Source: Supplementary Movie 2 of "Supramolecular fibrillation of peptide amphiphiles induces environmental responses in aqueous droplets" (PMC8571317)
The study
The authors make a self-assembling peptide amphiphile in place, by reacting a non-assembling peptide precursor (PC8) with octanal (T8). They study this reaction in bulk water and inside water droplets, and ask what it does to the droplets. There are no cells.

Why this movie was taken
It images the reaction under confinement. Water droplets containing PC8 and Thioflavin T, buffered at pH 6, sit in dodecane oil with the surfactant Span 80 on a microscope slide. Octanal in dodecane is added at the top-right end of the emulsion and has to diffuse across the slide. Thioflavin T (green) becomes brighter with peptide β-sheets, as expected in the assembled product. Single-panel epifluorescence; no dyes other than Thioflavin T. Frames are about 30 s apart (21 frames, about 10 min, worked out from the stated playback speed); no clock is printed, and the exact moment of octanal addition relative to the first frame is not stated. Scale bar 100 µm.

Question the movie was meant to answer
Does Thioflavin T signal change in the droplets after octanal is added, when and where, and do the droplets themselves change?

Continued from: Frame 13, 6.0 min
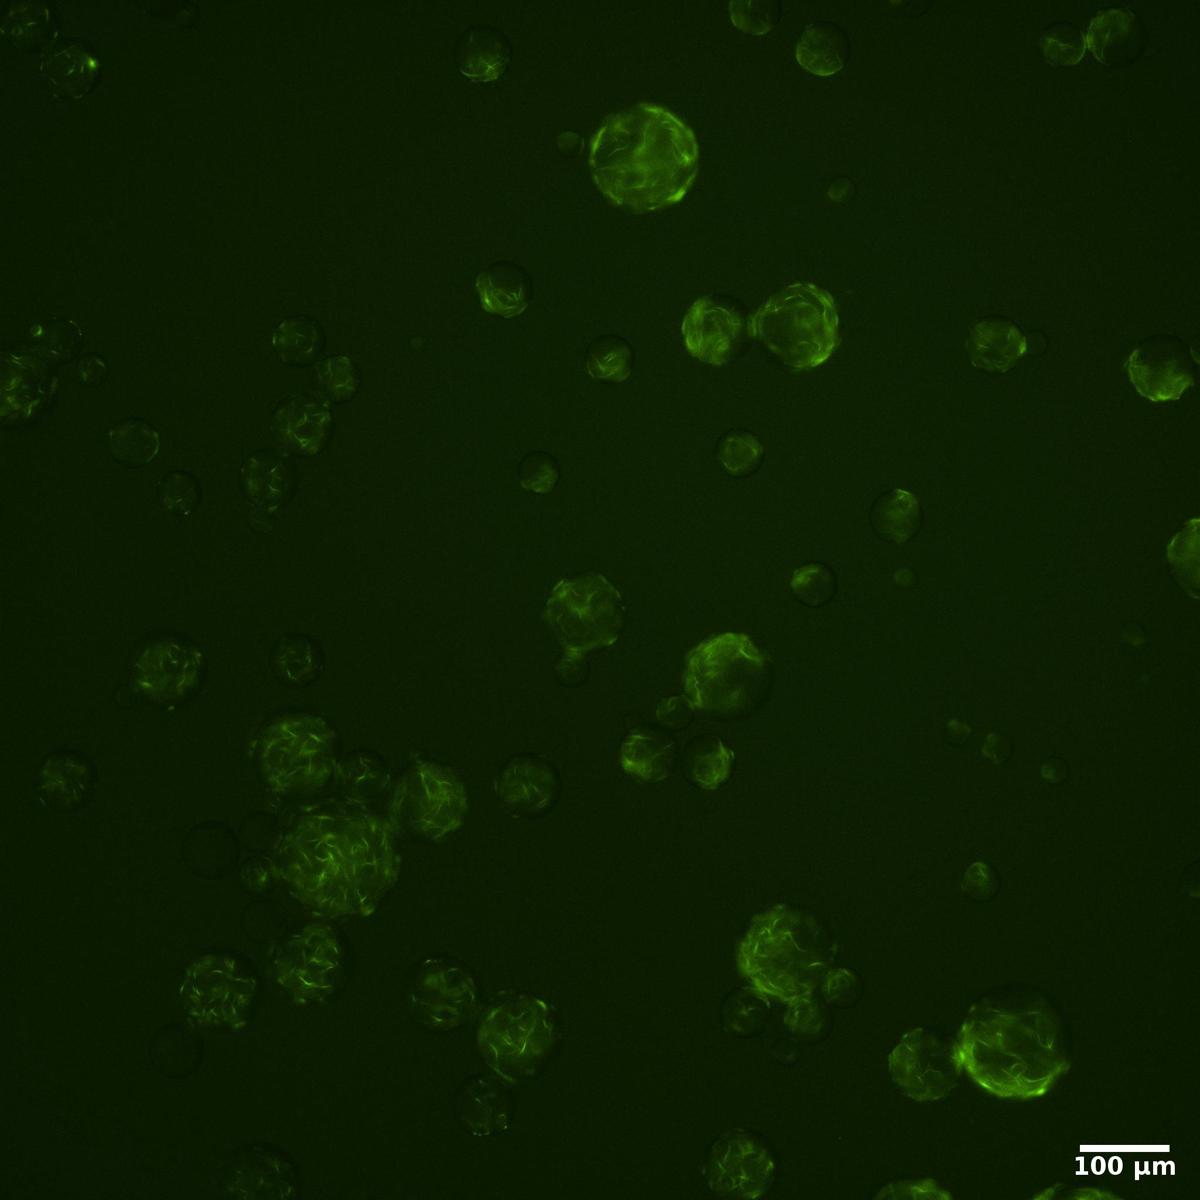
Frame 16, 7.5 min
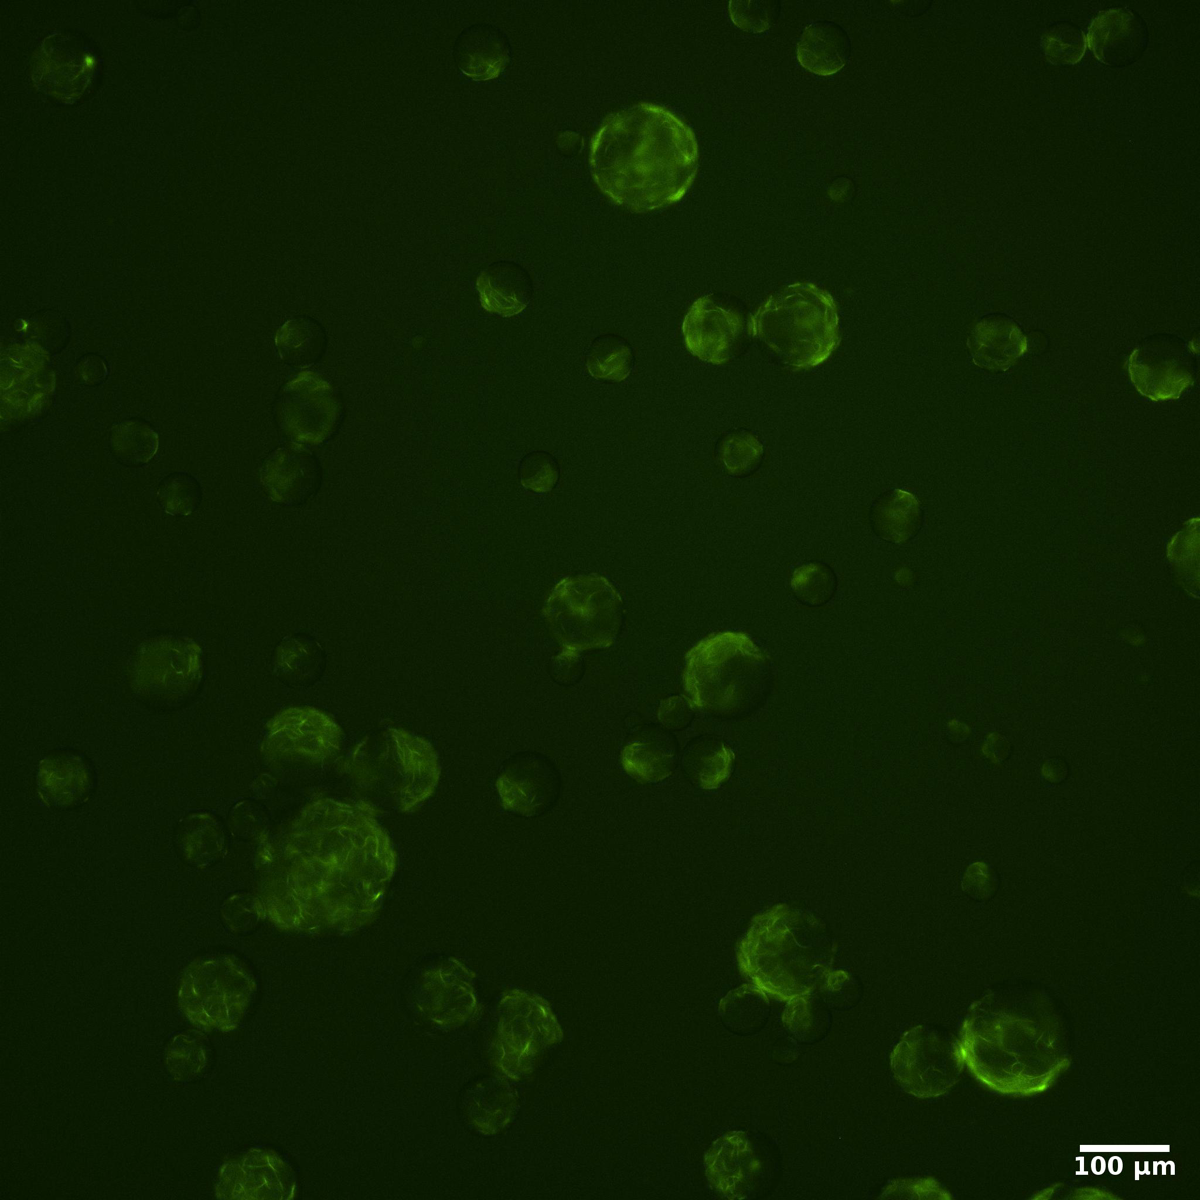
Assembly has now reached nearly all of the far-side stragglers. Three small droplets that were dark at 6.0 min hold Thioflavin T-bright fibres by 6.5 min, so they were delayed rather than unreactive, probably by late octanal supply or chance nucleation.

Fusion is concentrated among these recently lit droplets. In the far corner two droplets (about 76 and 63 µm), both lit by 6.0 min, are one of about 88 µm by 6.5 min, which conserves their volume. By 7.0 min the largest cluster droplet has absorbed the lit neighbour below it, the small droplet between its upper neighbours has joined one of them, and a pair in the upper chain has merged. On the octanal-facing side, by contrast, lit pairs that bulge together stay joined but separate, with fibres still gathering at their contact. Droplets may therefore fuse mainly around the onset of assembly, before mature fibre networks or interfacial films arrest it. The large fused droplet is still lumpy at 7.5 min, so fibres can sometimes slow rounding.

Newer droplets now repeat the one-sided crowding seen earlier, so it appears to follow network age.

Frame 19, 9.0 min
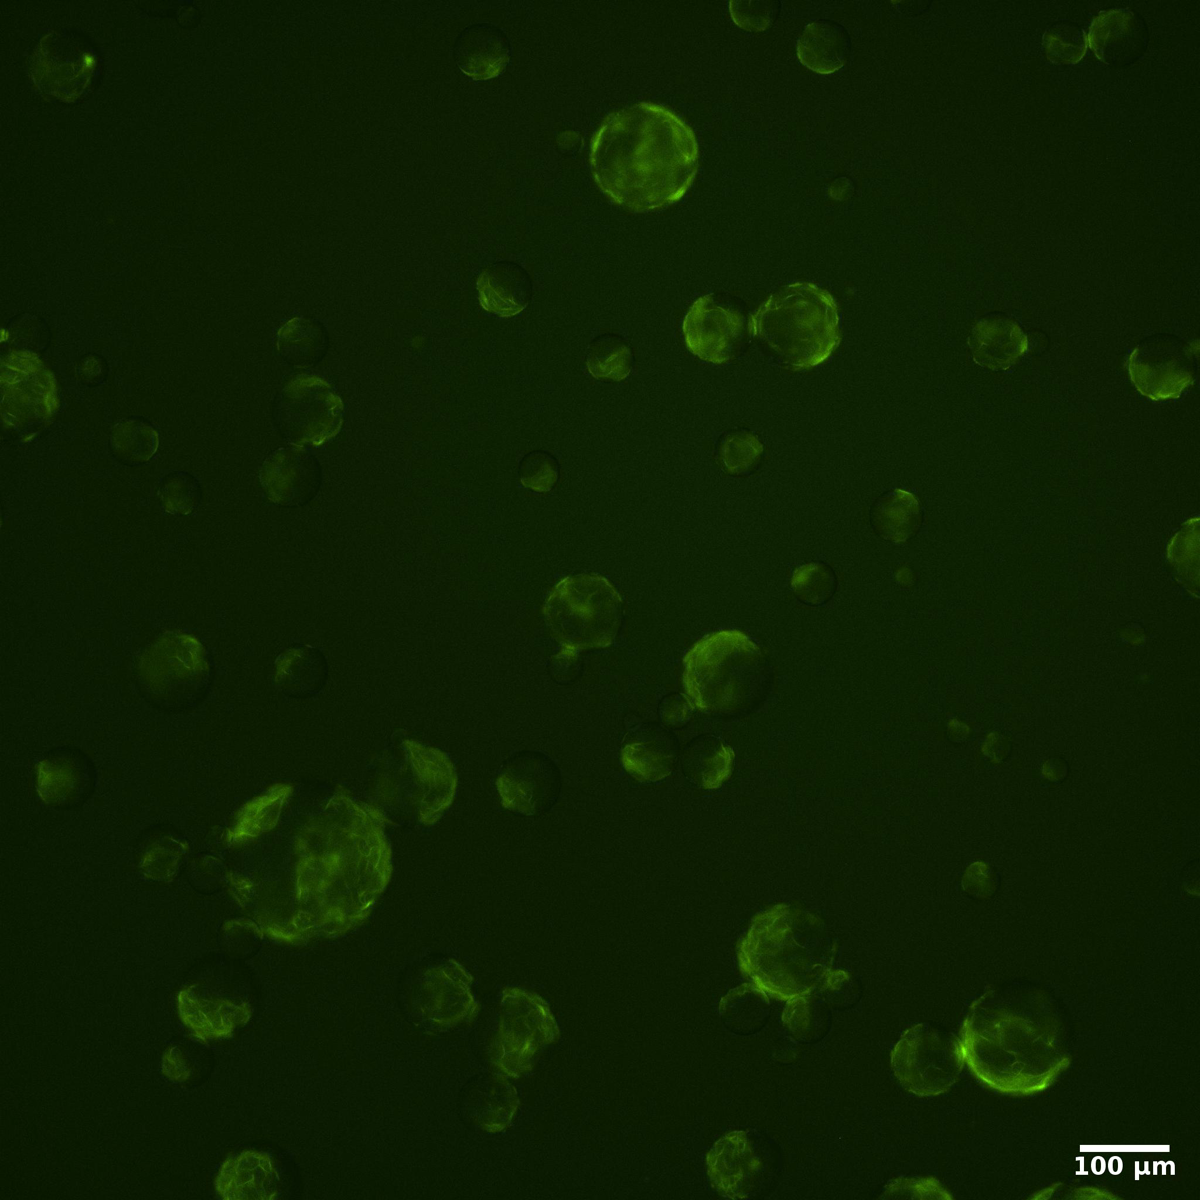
The emulsion is settling, with one last large fusion on the far side. Between 7.5 and 8.0 min the biggest cluster droplet absorbs its lit upper neighbour, giving a nearly round droplet about 180 µm across. The water merged but the fibres did not mix: a compact Thioflavin T-bright mass, probably the neighbour's network, stays apart from the larger one, with a dim gap between them, through 9.0 min. The networks therefore behave as cohesive sheets or gels rather than freely dispersed fibres, and the lumpiness at 7.5 min only delayed rounding. The masses may well be patches on the interface rather than gels suspended in the water: in a confocal stack of reacted droplets from the same study, fibres line the interface and the core is dark.

Fibres also draw to one side in several other far-side droplets, most clearly the one below the cluster, while outlines stay round. This supports ageing by bundling or contraction, although settling or sticking to an interface could contribute.

On the octanal-facing side almost nothing changes, and joined pairs remain separate. Early droplets appear arrested, consistent with a limited fusion window, though stable Thioflavin T signal cannot show that coupling has finished.

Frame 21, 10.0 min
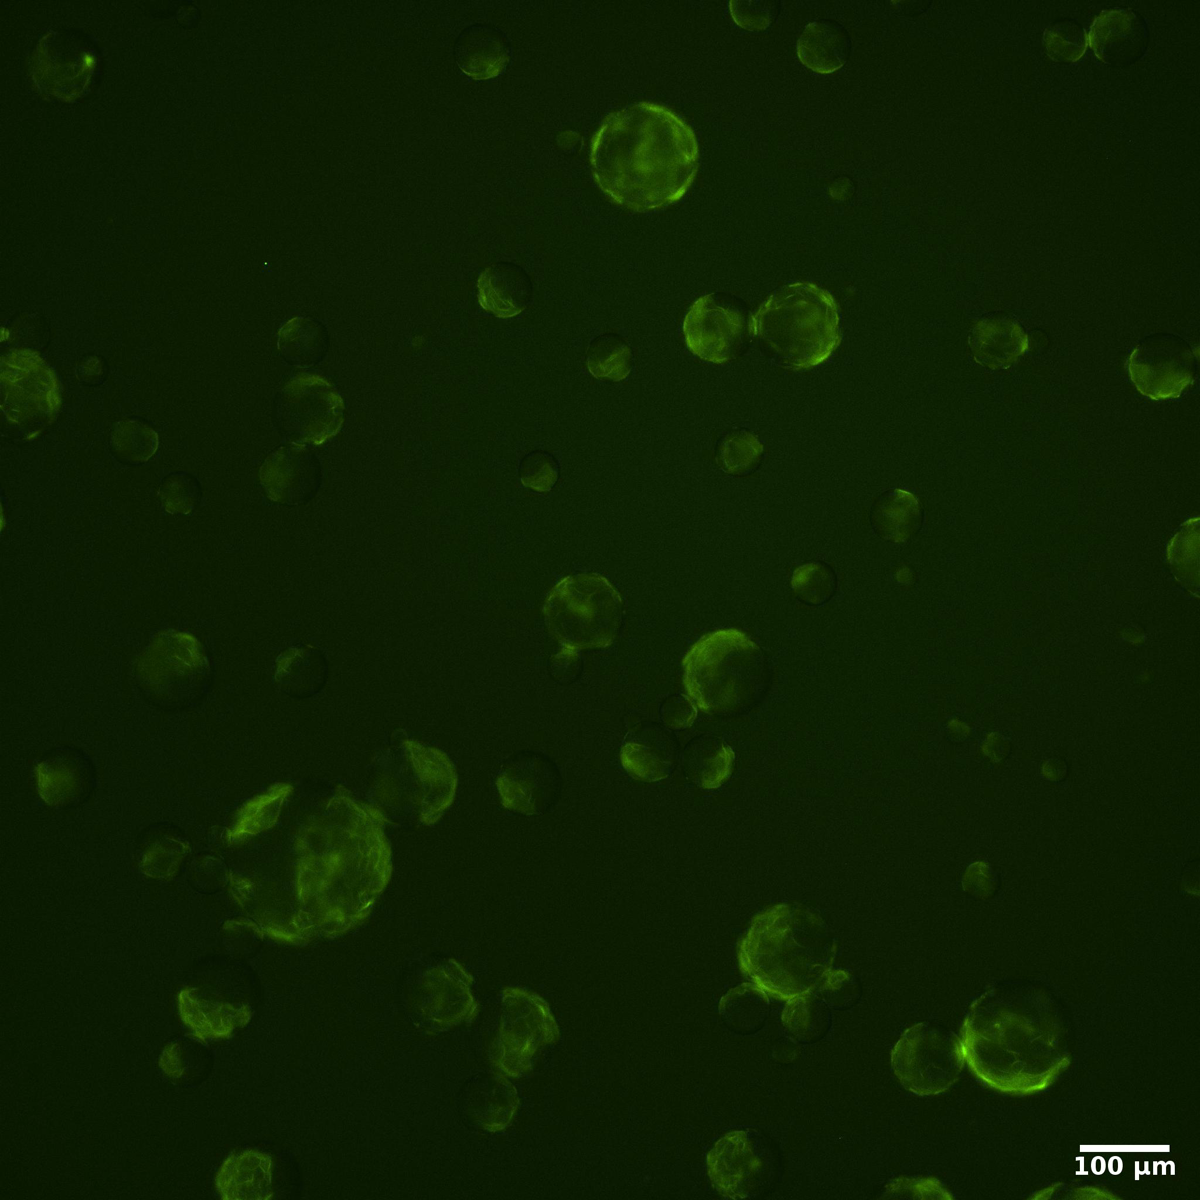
The emulsion has nearly stopped changing, and no further fusion is visible. The three small droplets clinging to the far-side edge of the largest droplet all keep their outlines from 9.0 to 10.0 min, including the lower one (about 45 µm), whose fibres are drawn into a bright cap toward its contact. They stay attached but separate, so the larger droplet's interface no longer takes in even its smallest neighbours. The two main fibre masses inside it also stay apart, supporting cohesive networks.

Elsewhere fibre patterns, brightness and outlines hold nearly steady, apart from slightly tighter crowding in one small far-side droplet. Joined pairs on the octanal-facing side remain separate, with their contacts still rich in fibres, so their arrest has lasted several minutes.

Overall, assembly swept from the octanal side across the emulsion, and fusion moved with it, usually just after a droplet lit up but in one pair just before. This supports octanal and its amphiphile product destabilising Span 80-coated interfaces, with mature networks probably later resisting fusion. Without an octanal control that cannot couple, the movie cannot exclude a direct effect of octanal.

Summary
The system couples octanal, which travels through the oil, to PC8 in water droplets. The amphiphile product assembles into fibres that Thioflavin T reports. Until 2.0 min the droplets drift but show no assembly. At 2.5 min the first droplets light up on the octanal-facing side. Single droplets fill with streaks within about 30–60 s, probably because product crosses a nucleation threshold and then grows fast. Assembly crosses the field at roughly 300 µm/min: it passes the middle by 4.5 min, reaches most far-side droplets by 6.0 min and most stragglers by 7.5 min.

Fusion travels with it, on the octanal-facing side from about 4.0 min and on the far side from 5.5 to 8.0 min. Most fusing droplets are already lit, but one far-side pair merges about 30 s before any Thioflavin T signal. Octanal or amphiphile probably disturbs the Span 80 layer that had kept touching droplets apart. Meanwhile fine streaks coarsen into bands and one-sided masses, suggesting that networks bundle or contract, probably along the interface. By 10.0 min the largest fused droplet, about 180 µm across, holds two separate fibre masses, and most of the emulsion is steady.

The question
The movie answers clearly that Thioflavin T signal rises after octanal is added, and where and in what order. Droplets are dark at 0.0 min, lit only along the octanal-facing side at 3.0 min, lit about halfway across at 4.5 min, and lit almost everywhere by 7.5 min. The delay from addition is unknown.

The droplets also change: several fuse (3.5–4.0, 4.0–4.5, 4.5–6.0, 6.0–7.0 and 7.5–8.0 min), while fibres rearrange inside them and gather at contacts. The study's octanal-free control movie, made with enzyme-loaded droplets, shows no fibres and no evident fusion among droplets that touch throughout, so octanal is probably needed. The cause of fusion is still only partly answered, because octanal arrives together with its product and there is no uncoupled-octanal control. Thioflavin T supports β-sheet assembly but does not prove the product's identity.

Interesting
1. One pair fuses while still dark, most others soon after lighting, and some joined pairs on the octanal-facing side stay separate from 4.5 to 10.0 min with fibres accumulating at their contact. Fusion may have a limited window around the onset of assembly, before fibre networks or interfacial films arrest it. I am moderately sure of the pattern, less of the cause. Bringing droplets into contact at set times, with interfacial rheology and a non-coupling octanal analogue, would test it.

2. Fibres gather on one side, and two masses stay apart after fusion. A confocal stack of reacted droplets from the same study shows fibres lining the interface around a dark core, so these are probably cohesive interfacial sheets that contract or bundle. I am fairly sure of the redistribution, but settling or adhesion could produce it. Time-resolved confocal stacks, photobleaching and tracer beads would help.

3. Neighbouring droplets light up at different times, yet each switches abruptly, and large ones are not delayed. Chance nucleation could explain this, but so could uneven octanal supply. I am unsure. Preformed fibre seeds, uniform octanal and monodisperse droplets would separate them: seeding should narrow the spread if nucleation limits.

